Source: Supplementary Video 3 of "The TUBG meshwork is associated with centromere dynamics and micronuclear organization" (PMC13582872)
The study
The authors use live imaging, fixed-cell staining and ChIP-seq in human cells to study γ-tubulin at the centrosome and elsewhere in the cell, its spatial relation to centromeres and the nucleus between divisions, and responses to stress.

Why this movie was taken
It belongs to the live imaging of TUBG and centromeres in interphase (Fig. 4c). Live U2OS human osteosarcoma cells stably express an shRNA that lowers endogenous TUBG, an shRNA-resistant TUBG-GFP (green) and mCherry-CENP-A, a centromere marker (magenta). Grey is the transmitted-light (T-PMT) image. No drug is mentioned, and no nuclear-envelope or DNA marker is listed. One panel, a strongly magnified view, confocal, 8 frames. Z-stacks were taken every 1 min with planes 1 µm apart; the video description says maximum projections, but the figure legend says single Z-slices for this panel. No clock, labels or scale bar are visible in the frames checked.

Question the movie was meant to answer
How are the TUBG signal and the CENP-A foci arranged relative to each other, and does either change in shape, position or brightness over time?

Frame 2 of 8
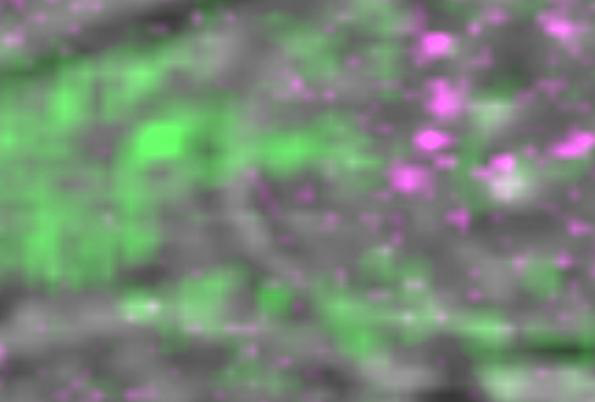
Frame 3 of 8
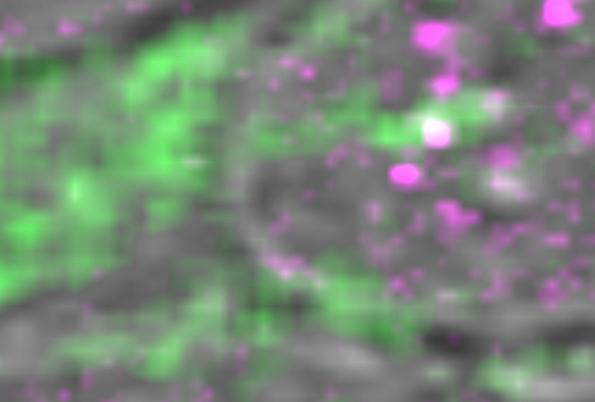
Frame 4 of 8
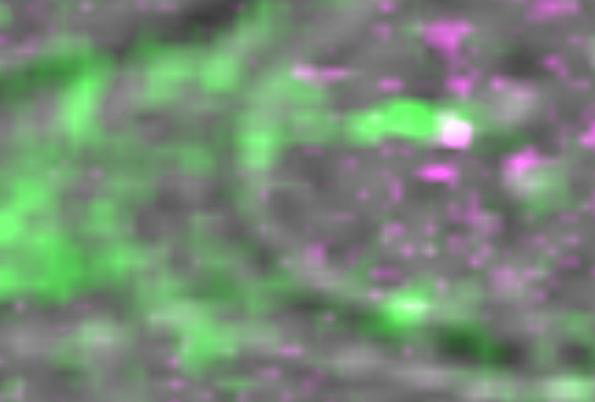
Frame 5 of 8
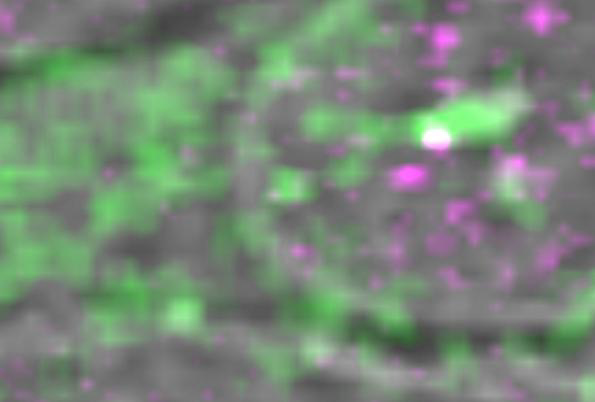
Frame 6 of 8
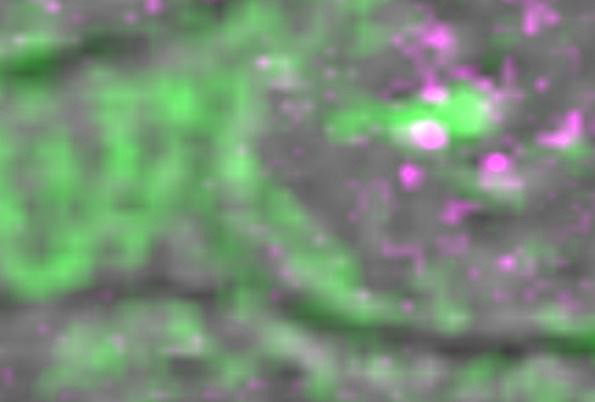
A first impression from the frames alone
One centromere acquires and loses TUBG overlap while a nearer neighbour never does. The focus on the path is a nearly pure CENP-A signal in frame 2, is mixed with TUBG and transmitted light in frames 3-7 (only at its edge by frame 7), and is nearly pure again in frame 8. The neighbouring focus lies as near or nearer to the border but shows no comparable overlap in any frame. Random filling of the nuclear area with TUBG would not predict this selectivity. It may reflect a centromere docked at a fold or nuclear body that TUBG also uses, rather than binding to CENP-A. One locus and one episode cannot exclude stacking in depth.

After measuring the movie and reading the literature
Tubulin strand briefly overlaps one centromere; no preference shown
In one film, a bright strand of gamma-tubulin lies over one centromere for five frames and then is gone, while a neighbour that the strand never reaches stays free of it, so the film shows a brief overlap but no choice of one centromere over another.

The test that would decide the question cannot be run: there is no Z-stack, no envelope marker and only one strand in one cell. What follows is limited to that case.

Between divisions centromeres lie inside the nucleus, and γ-tubulin is mostly outside it. Here a γ-tubulin strand reaches from the nuclear border over one centromere. The observation is real. That centromere's green is at background in frames 1-2, rises by 68-119 grey levels in frames 3-7 and is +5 in frame 8; the neighbour nearer the border never exceeds +11. Magenta does not leak into green, because saturated foci have background green when the strand is absent. Grey light cannot be fully removed from the composite, but the green at this focus continues into the strand.

The inferred selectivity is not supported. The neighbour was 29-47 pixels from the bar and so was never exposed to it. Of five tracked foci, one was inside the bar in 5 of 5 frames and four in none. When the same five-frame bar sequence is moved and rotated at random over these foci, some focus is inside for all five frames in 26% of placements, and exactly one for at least four frames in 46%. Frame by frame, one focus is hit in 43-54%. The overlapped centromere shifts with its neighbour rather than with the bar, though five frames give little power.

Several measurements go against plain geometry. Green at the focus is above comparable strand positions in two of five frames. A focus beside a grey body gains green at 42 pixels from the bar, perhaps from transmitted light. In Video 1 the centrosome holds a focus centre in 10 of 30 frames against 3.9 expected by random shifts, so closeness there may be more than chance; frames are not independent, and that is the centrosome, not this strand.

Similar overlap is seen in 2 of 5 other movies opened, both with the centrosome. The legend says single Z-slices and the video text says projections, so stacking in depth, a fold or a passing centrosomal body all stay open.

The source paper already reports transient association of γ-tubules with specific centromeres in this panel and disclaims direct interaction. Reviewers raised the chance question. Source data are listed for other figures but not Fig. 4, and its image was not available.

Verdict: a brief overlap that the paper reports; seen once. Preference, docking and cause are untested.

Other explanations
1. Selective docking or capture of A (about 10%). For: 5 of 5 frames; slight excess green in 2 of 5; Video 1 contacts 10 of 30 frames vs 3.9 expected. Against: group null gives 5/5 in 26% of placements; A does not follow the bar. The deciding tests (many strands, 3D, envelope marker) cannot be run here.
2. Nuclear fold holding TUBG with A at its edge (about 25% as the nature of the bar; compatible with geometry). For: A is on the flank, strand points in from the grey border. Against: no envelope marker; no direct evidence of a fold.
3. Centrosome or other TUBG body passing through the plane, stacked in depth (about 30% as the nature of the bar; compatible). For: compact elongated bar; legend says single Z-slices while the video text says projections; centrosomes in Videos 1-2 are elongated and overlap foci. Against: it joins leftward TUBG as a strand; identity unknown.
4. Bleed-through from magenta: not seen in frames 1, 2, 8 or at B.
5. Transmitted-light whitening alone: unlikely for A, since green is continuous with the bar, but may explain D.
6. Saturation and upscaling enlarge the apparent overlap: probable contributor (foci clipped at 255, strong interpolation).

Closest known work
PMC13582872 (source; opened): the nearest. Same movie and same transient association with specific centromeres. Left over here: only the per-focus green trace, the off-path neighbour and the random-placement control, which weaken a reading rather than add a finding.
PMC10488117 (opened, passages): same group; γ-tubules contact and pass through the nucleus; no centromere result in passages read.
PMC6214090 (opened, passages): review; γ-tubules at envelope folds and through the nucleus; no live centromere overlap in passages read.
PMC9243388 (opened, passages): nucleoplasmic reticulum review; invaginations can carry microtubules; supports the fold rival only.
PMC13510849 and PMC7618776 (abstracts only): stable centromere clustering at the interphase centrosome or spindle pole body in Dictyostelium and fission yeast.

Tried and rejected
Bleed-through (not seen). Transmitted light as sole cause at A (unlikely). Coupled movement of A and bar (r=-0.30 over 5 frames; low power). Enrichment at A over same-offset strand positions (2 of 5 frames only). Per-frame random bar placement (43-54% exactly one focus) and five-frame group placement (26% for 5/5): observed case ordinary; the result depends on hand-set bar threshold and placement area. A strict distance rule for all foci (D fails it). Video 1 random-shift control went the other way: 10 of 30 frames vs 3.9. My first draft said C was also overlapped; narrowed to edge signal, 0 of 5 frames inside.

